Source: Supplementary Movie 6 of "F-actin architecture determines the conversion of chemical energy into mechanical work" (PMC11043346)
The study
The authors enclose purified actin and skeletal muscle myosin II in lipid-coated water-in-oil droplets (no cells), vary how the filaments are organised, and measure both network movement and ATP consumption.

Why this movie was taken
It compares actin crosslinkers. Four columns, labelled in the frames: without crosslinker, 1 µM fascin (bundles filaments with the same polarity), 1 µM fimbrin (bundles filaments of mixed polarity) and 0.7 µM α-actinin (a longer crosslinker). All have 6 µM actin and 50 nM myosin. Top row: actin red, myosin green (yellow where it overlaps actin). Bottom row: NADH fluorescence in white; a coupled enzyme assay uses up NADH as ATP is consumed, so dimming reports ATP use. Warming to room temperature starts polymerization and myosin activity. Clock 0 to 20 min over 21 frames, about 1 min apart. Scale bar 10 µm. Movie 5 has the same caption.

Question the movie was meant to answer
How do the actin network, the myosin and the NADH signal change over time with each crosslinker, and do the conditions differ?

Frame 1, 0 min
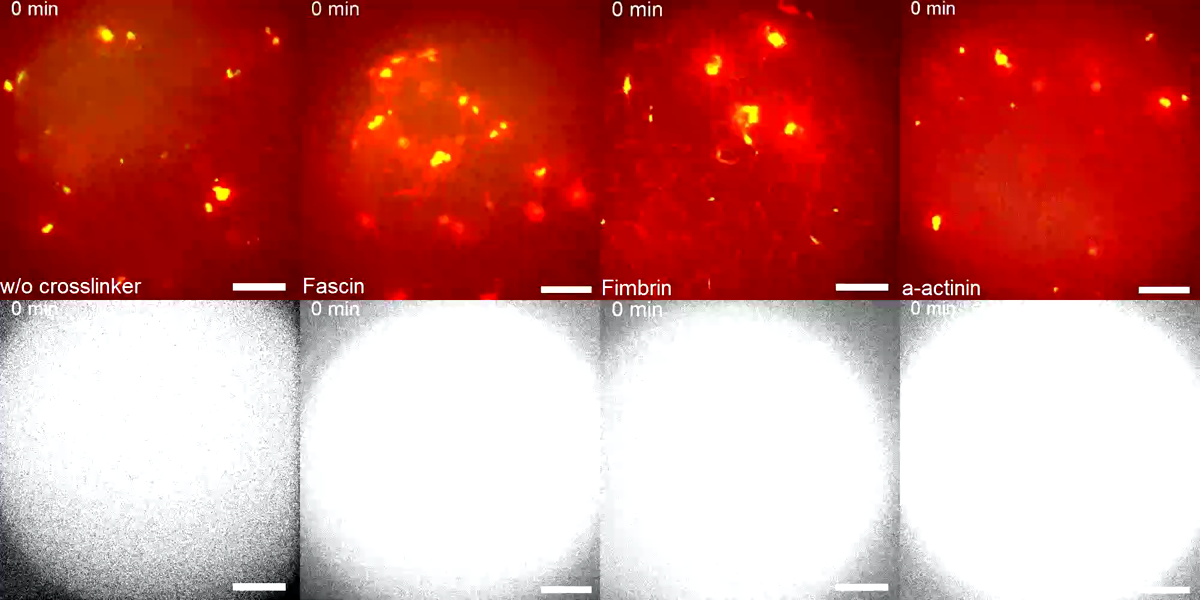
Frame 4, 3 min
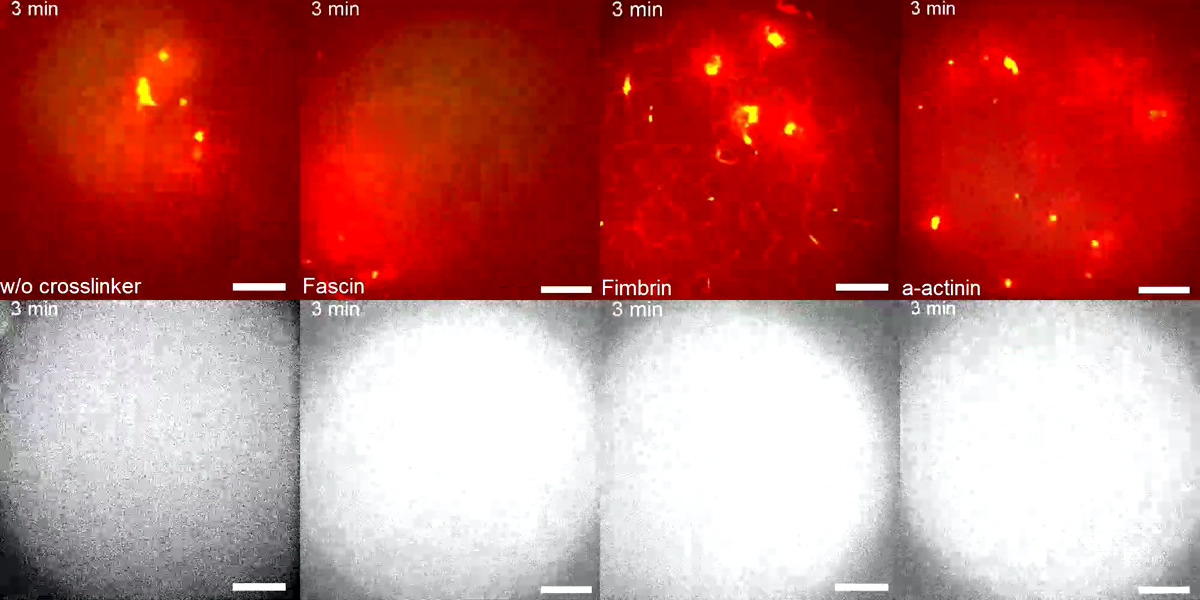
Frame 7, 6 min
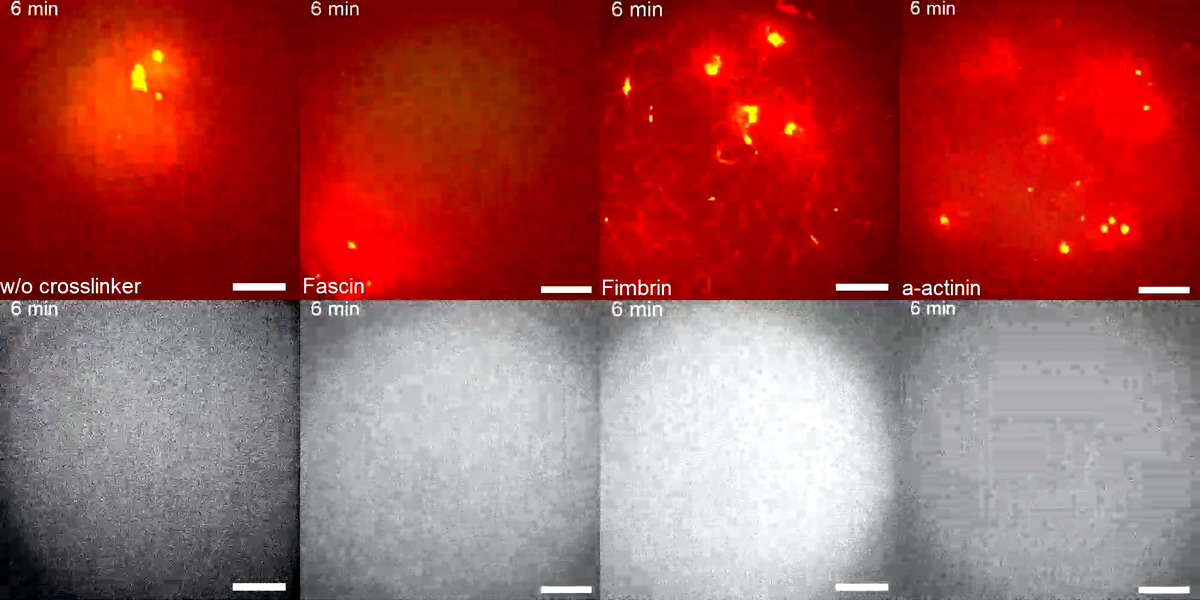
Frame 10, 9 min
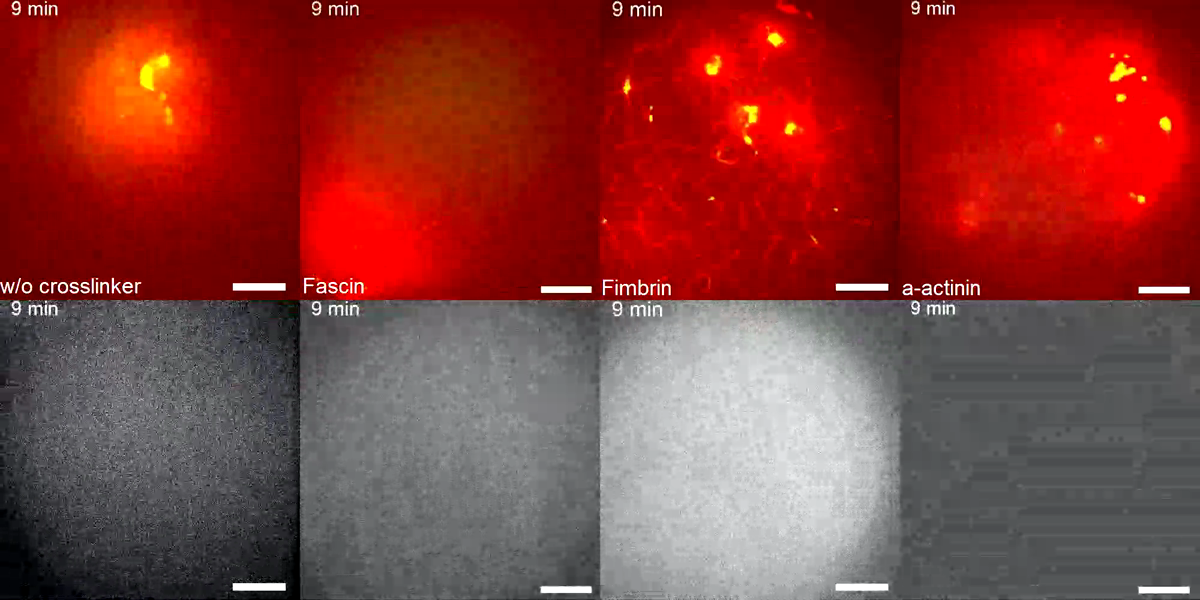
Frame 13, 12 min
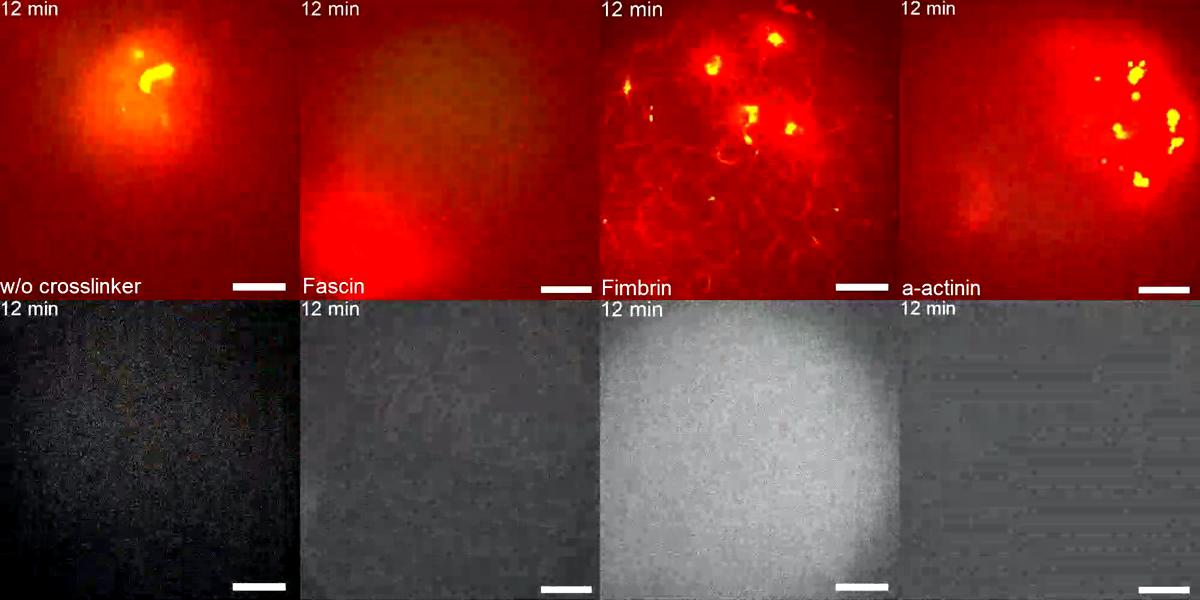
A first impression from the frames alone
Two networks without early whole-droplet contraction show the fastest and the slowest NADH loss. Frames: until about 6 min neither the α-actinin nor the fimbrin network contracts as a whole. Yet α-actinin leaves NADH saturation at about 3-4 min and is near its surroundings by 8 min, while fimbrin is still mostly saturated at 6 min and still falling at 20 min. Lack of large-scale contraction therefore does not predict ATP use. Inference: local freedom may matter more. α-Actinin foci jitter and regroup minute by minute, so myosin may take productive local strokes on loosely linked filaments, whereas tight fimbrin bundles may load heads into slow-release states or exclude them. Knowledge: load can slow ADP or phosphate release from myosin II. Different starting NADH or droplet size could also contribute.

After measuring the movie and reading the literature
Still fimbrin networks use less ATP than α-actinin's
In these cell-free droplets, actin linked by α-actinin moves and shrinks while its energy-reporting dye fades early, whereas fimbrin-linked actin stands nearly still and its dye fades late, so the two are not a pair of equally non-contracting networks, and the paper already plots this difference.

Myosin pulls actin together and burns ATP; in these droplets NADH dims as ATP is used. The first reader paired α-actinin and fimbrin as two networks that do not contract early yet sit at opposite ends of NADH loss, and concluded that contraction does not predict ATP use.

What cannot be tested comes first: the NADH panels start clipped and have different display ranges, so they give no rates; load on myosin is not measured; and α-actinin was used at 0.7 µM against 1 µM fimbrin, for stock reasons.

The contrast in onset is real. α-Actinin leaves saturation before fimbrin in 2 of 2 movies. Unclipped edge pixels in Movie 6 agree, and without myosin the edges hardly change in the same 3 minutes. 'Fastest' is weaker: α-actinin has the steepest centre slope in Movie 6 but not in Movie 5, where it matches fimbrin, and the paper finds it not different from uncrosslinked.

The pairing is wrong. Fimbrin is nearly motionless in 2 of 2 droplets after an early shift. α-Actinin compacts in 2 of 2: from about 4 min in Movie 6, while NADH is falling, and from the first distinct interval in Movie 5. So the pair is a contracting network with early NADH loss and a still one with late loss, which agrees with a link between contraction and ATP use.

The paper reports this with replicates: 46.0 µM/min for α-actinin, 50.2 uncrosslinked, 18.5 fimbrin, and power in the same order of high and low. Droplet size and myosin-free ATP use do not differ between crosslinkers. One of its measures cuts the other way: fluorescence-based power for fimbrin is higher than by displacement and not different from fascin, so 'still' depends on method. The reader's general point is also there, from better cases: Arp2/3 networks burn ATP with little contraction, and gelsolin-freed myosin burns more than a contractile network.

The mechanism is untested. The authors propose narrow spacing, trapping and load-slowed hydrolysis; blocked access to tight bundles would look the same. PMC3388086 shows that crosslinker type and dose set contraction, without ATP in the passages I read.

One remnant: in the Movie 6 α-actinin droplet, edge NADH falls by about half its range before net compaction. That is 1 of 2 droplets, in one plane, with blurred pixels. I give it 6%. The finding is in the source paper, which corrects its premise.

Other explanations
1. Display scaling and clipping alone, 5%: they spoil single-droplet slopes (Movie 5 slopes do not repeat), but onset order holds 2 of 2, edge pixels agree in Movie 6, and calibrated data agree. The Movie 5 fimbrin edge trace is unusable (1000 px, rises 216 to 234).
2. Droplet size or starting NADH, 4%: diameters n.s. between crosslinkers; fimbrin low across sizes, but fascin shows a significant size trend (Supp Fig 2B,E). Starting NADH is clipped and unreadable here.
3. Bleaching or actin/crosslinker ATPase, 3%: myosin-free droplets use about 2 µM/min, all comparisons n.s., 5-15% loss in 20 min with α-actinin mean curve lowest (Supp Fig 9C,D).
4. Crosslinker dose rather than type, 3% as the whole cause: untested.
5. As molecular reason, fimbrin bundles block myosin access instead of loading bound heads, about 35%: not excluded; foci lie on fimbrin actin but engaged fraction is unknown.
6. Local freedom instead of global contraction: 1 of 2 droplets has edge NADH loss before net compaction; Movie 5 speaks against. Edge pixels carry blur, and one plane misses vertical compaction. The paper's gelsolin and Arp2/3 data support the general idea, for other networks.

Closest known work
PMC11043346 (source, opened): same experiment and contrast, calibrated and replicated; it states that α-actinin contracts, which corrects the reader. PMC3388086 (passages opened): crosslinker type and dose alter contraction of reconstituted active gels, high α-actinin suppressing it; no ATP measure in the passages returned, and the fimbrin passage concerns cells. Weirich et al., Biophys J 2021: known only through the source's account of myosin confined on fimbrin bundles; not found in search, not opened. Left as new: nothing established; only the untested order of ATP use and compaction in one droplet.

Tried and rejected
Centre slopes as ATP rates: rejected, as clipping, end levels and repeated frames distort them and Movie 5 does not repeat the Movie 6 ranking. Linking moving α-actinin foci: not reliable at 1 min (green correlation 0.34-0.79), so 'jitter' is seen but not measured as displacement. Movie 5 fimbrin edge trace: not used. Earlier wording that edge order was confirmed generally is narrowed: α-actinin against fimbrin by edge pixels rests on Movie 6 only.

